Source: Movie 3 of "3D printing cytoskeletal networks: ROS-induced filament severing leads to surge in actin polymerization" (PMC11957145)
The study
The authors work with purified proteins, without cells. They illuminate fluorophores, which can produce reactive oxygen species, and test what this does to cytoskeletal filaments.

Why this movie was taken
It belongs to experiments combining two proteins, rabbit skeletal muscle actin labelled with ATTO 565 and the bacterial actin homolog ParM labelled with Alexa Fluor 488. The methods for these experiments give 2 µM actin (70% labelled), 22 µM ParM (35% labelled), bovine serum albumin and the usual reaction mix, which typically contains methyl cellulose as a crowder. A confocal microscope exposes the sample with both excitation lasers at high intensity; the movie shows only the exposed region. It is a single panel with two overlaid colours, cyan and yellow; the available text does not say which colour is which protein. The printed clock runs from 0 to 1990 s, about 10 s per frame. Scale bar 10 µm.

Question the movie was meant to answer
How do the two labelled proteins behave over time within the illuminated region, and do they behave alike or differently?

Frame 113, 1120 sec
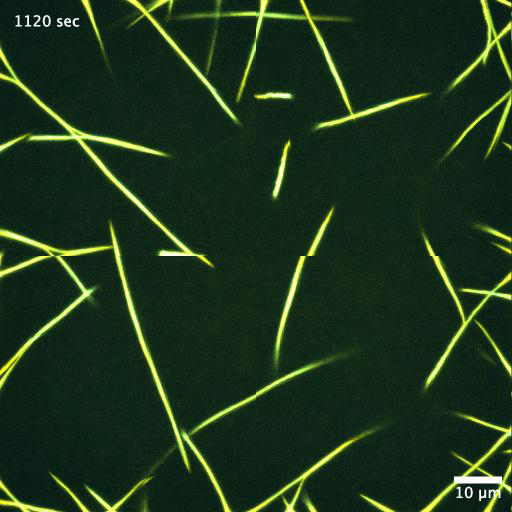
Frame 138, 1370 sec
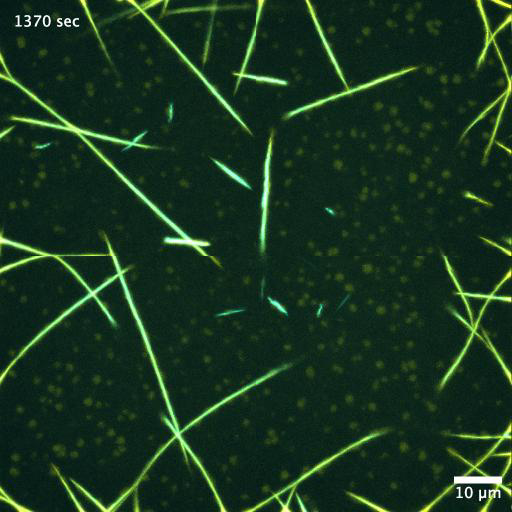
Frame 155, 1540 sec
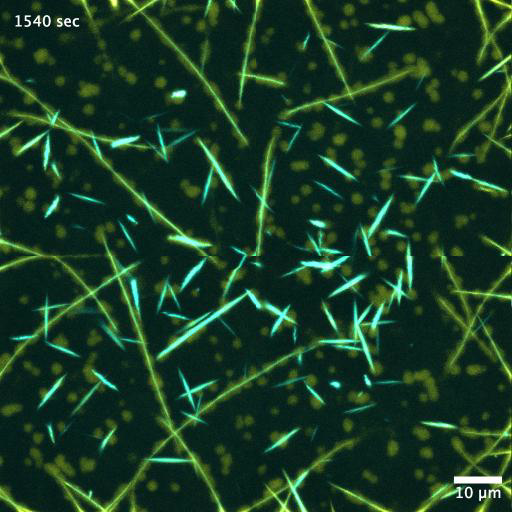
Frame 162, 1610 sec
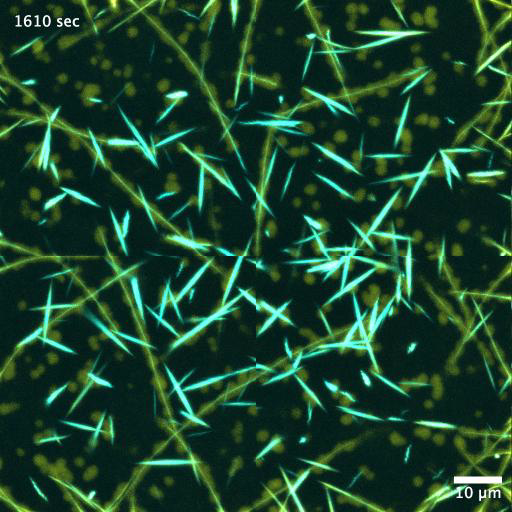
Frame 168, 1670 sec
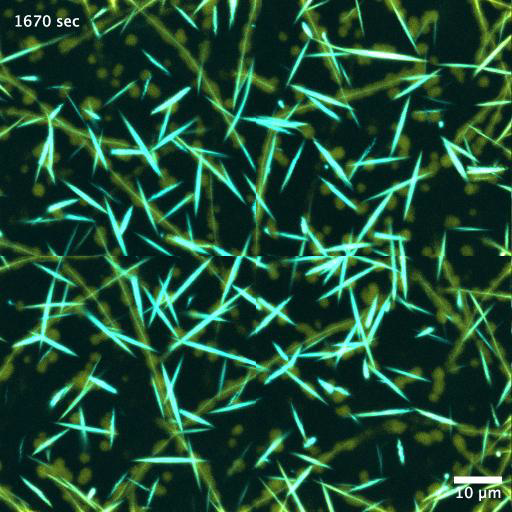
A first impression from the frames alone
The first protein nucleates a second time, about 1000 s after its first nucleation phase ended, while the old bundles are still present. Seen: nucleation of the first protein stops by about 190 s. A lone spindle appears by 1180-1200 s, several more after 1290 s, and close to a hundred by 1540 s. They are shorter and denser than the first-wave bundles. Established: simple nucleated growth depletes monomer once and would not normally restart beside abundant existing filaments. Inference: something renews supersaturation or creates seeds. Candidates are light-induced severing that releases many ends, fresh protein entering from outside, loss of an inhibitory interaction as the second protein leaves solution, or release of subunits from bundles. The haze of the first protein brightens beforehand, which fits renewed supply but does not separate these causes.

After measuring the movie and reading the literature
Bacterial filaments form twice under continuous light
In one recording under continuous strong light, a bacterial actin-like protein builds bundles, loses them while actin takes over, then builds a second crop about 17 minutes after the first, which the authors already plot; before the second crop its diffuse signal brightens most in the middle of the lit square, for a reason not tested.

ParM, a bacterial relative of actin, polymerises here beside muscle actin under continuous laser light. Published labels make cyan ParM and yellow actin. Everything below is from one movie; no light-off, unexposed or ParM-only control exists in the files, so cause is untested.

The observation is real. ParM spindles appear mostly before 200 s, peak at 105 objects, then merge. Those bundles lose much of their ParM signal and fill with actin. A new spindle appears at 1170-1180 s and grows in place from 2 to 14 µm, so it did not drift in ready-made. ParM-dominant objects climb from 5 at 1290 s to 95 at 1540 s and 127 at 1660 s.

The authors already report it. Figure S17 plots this movie with two ParM peaks, and its caption says new ParM bundles form as actin disassembles. I found no stated cause.

The first reader's puzzle is partly softened. The 'old bundles' are by then mainly actin-labelled, with ParM signal per pixel about a third of its earlier value. And ParM shows dynamic instability; a published model already allows another assembly cycle once monomer is replenished.

The reader's idea of renewed supply or seeds gains support, not proof. Before the burst diffuse ParM rises in 61 of 61 measurable blocks, and 16 of 16 inner blocks rise more than the edge median; a wider bundle mask gives 14 of 14. Three control intervals lack a significant centre trend. Edge-first supply is therefore disfavoured. Old bundles gain ParM signal meanwhile, so they are unlikely to be the net source before 1300 s, unless fading actin dye had been quenching ParM dye.

I favour local build-up of light-severed short ParM filaments that later bundle, at about 45%. Figure S20 shows a similar actin sequence, haze then short bundles, but there the light had been switched off. Three results cut against me: actin haze falls most in the same central blocks, fitting relief from actin equally well (30%); only the earliest births are central, 6 of 6, against 15 of 42 overall; and no cut filament is resolved. Intrinsic ParM cycling (13%) stays open. Neither companion movie contains ParM.

Verdict: true and already plotted by the authors; cause unexplained. What remains new is one spatial measurement in one recording.

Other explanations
1. Relief from actin (about 30%): actin leaves and ParM takes over. For: from frames 97-101 to 126-130 actin haze falls 0.74 at the edge and 1.92 in the innermost blocks, mirroring the ParM rise of 1.55 and 3.14; old bundles lose actin as they gain ParM; Fig. 5b and S15 show anti-correlation. Against: actin haze level is still highest in the centre. May act together with severing; not separable here.
2. ParM dynamic-instability cycling, light not essential (about 13%): catastrophe, recharge, regrowth. For: haze depletion precedes ParM loss from bundles. Against: haze stays near 21.4-22.5 from 400 to 1000 s while bundles lose ParM (subunits could diffuse out or bleach); the mix typically holds slowly hydrolysed ATP-gamma-S.
3. Supply entering sideways as the trigger (about 5%): in no comparison do edge blocks lead. Supply from above or below is untested.
4. Net release from old bundles in view before 1300 s (about 4%): those bundles gain ParM signal per pixel. Caveat: if ATTO 565 quenches Alexa 488 by energy transfer, loss of actin would brighten ParM without any gain. That would also weaken this argument; it is untested.
5. Artefact or drift-in for the wave itself (under 3%): summed signal of the tracked spindle rises about 170-fold in place. The seam at y about 256 is a fixed imaging discontinuity and was masked.
6. Seeding on blobs or old bundles: 0 of 16 births on a blob against 14% of random positions; births 36 px from old bundles against 21.5 px random (n=19, p=0.04). Too few to exclude.

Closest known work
PMC11957145 (opened; the source, nearest): S17 reports and plots the second ParM wave in this movie. S20 shows, for actin, light producing diffuse signal without bundles, then short thick bundles after 10 minutes in the dark. Left as new: only that diffuse ParM rises most in the centre before the second wave, with light still on, in one movie.
PMC3794156 (opened): ParM after catastrophe 'can enter another cycle of filament formation' while ATP lasts. Same: renewed assembly after depletion. Differs: no light, actin or bulk bundle wave.
PMC9538341 (opened, excerpts): review of actin control by ROS. Differs: no ParM passages found.
PMC2443286 (abstract only): methylcellulose bundling of F-actin; no second wave.
Other searches found nothing nearer. Bulk tubulin oscillations are a lead from memory; a check did not retrieve them.

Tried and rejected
Birth detectors: one gave no output; one was swamped by moving bundles and blob rings; a stricter one found only 7 second-wave events although the wave is visible, so its count is discarded. The final one recovers the first wave (82) but undercounts the second (42), hence object counts. First tracking attempt used a wrong crop, redone in a check.
Results against my reading: actin haze falls most in the same central blocks; births overall not centre-biased, 15 of 42; S20b bundles need darkness; a weak inner hint in one control interval, 12 of 15 blocks, p=0.16.
Not supported: edge-first supply, net release from old bundles before 1300 s, blob seeding, drift-in. Simple bleed-through or a gain change does not fit because the actin haze falls while ParM rises, but loss of energy transfer is not excluded.

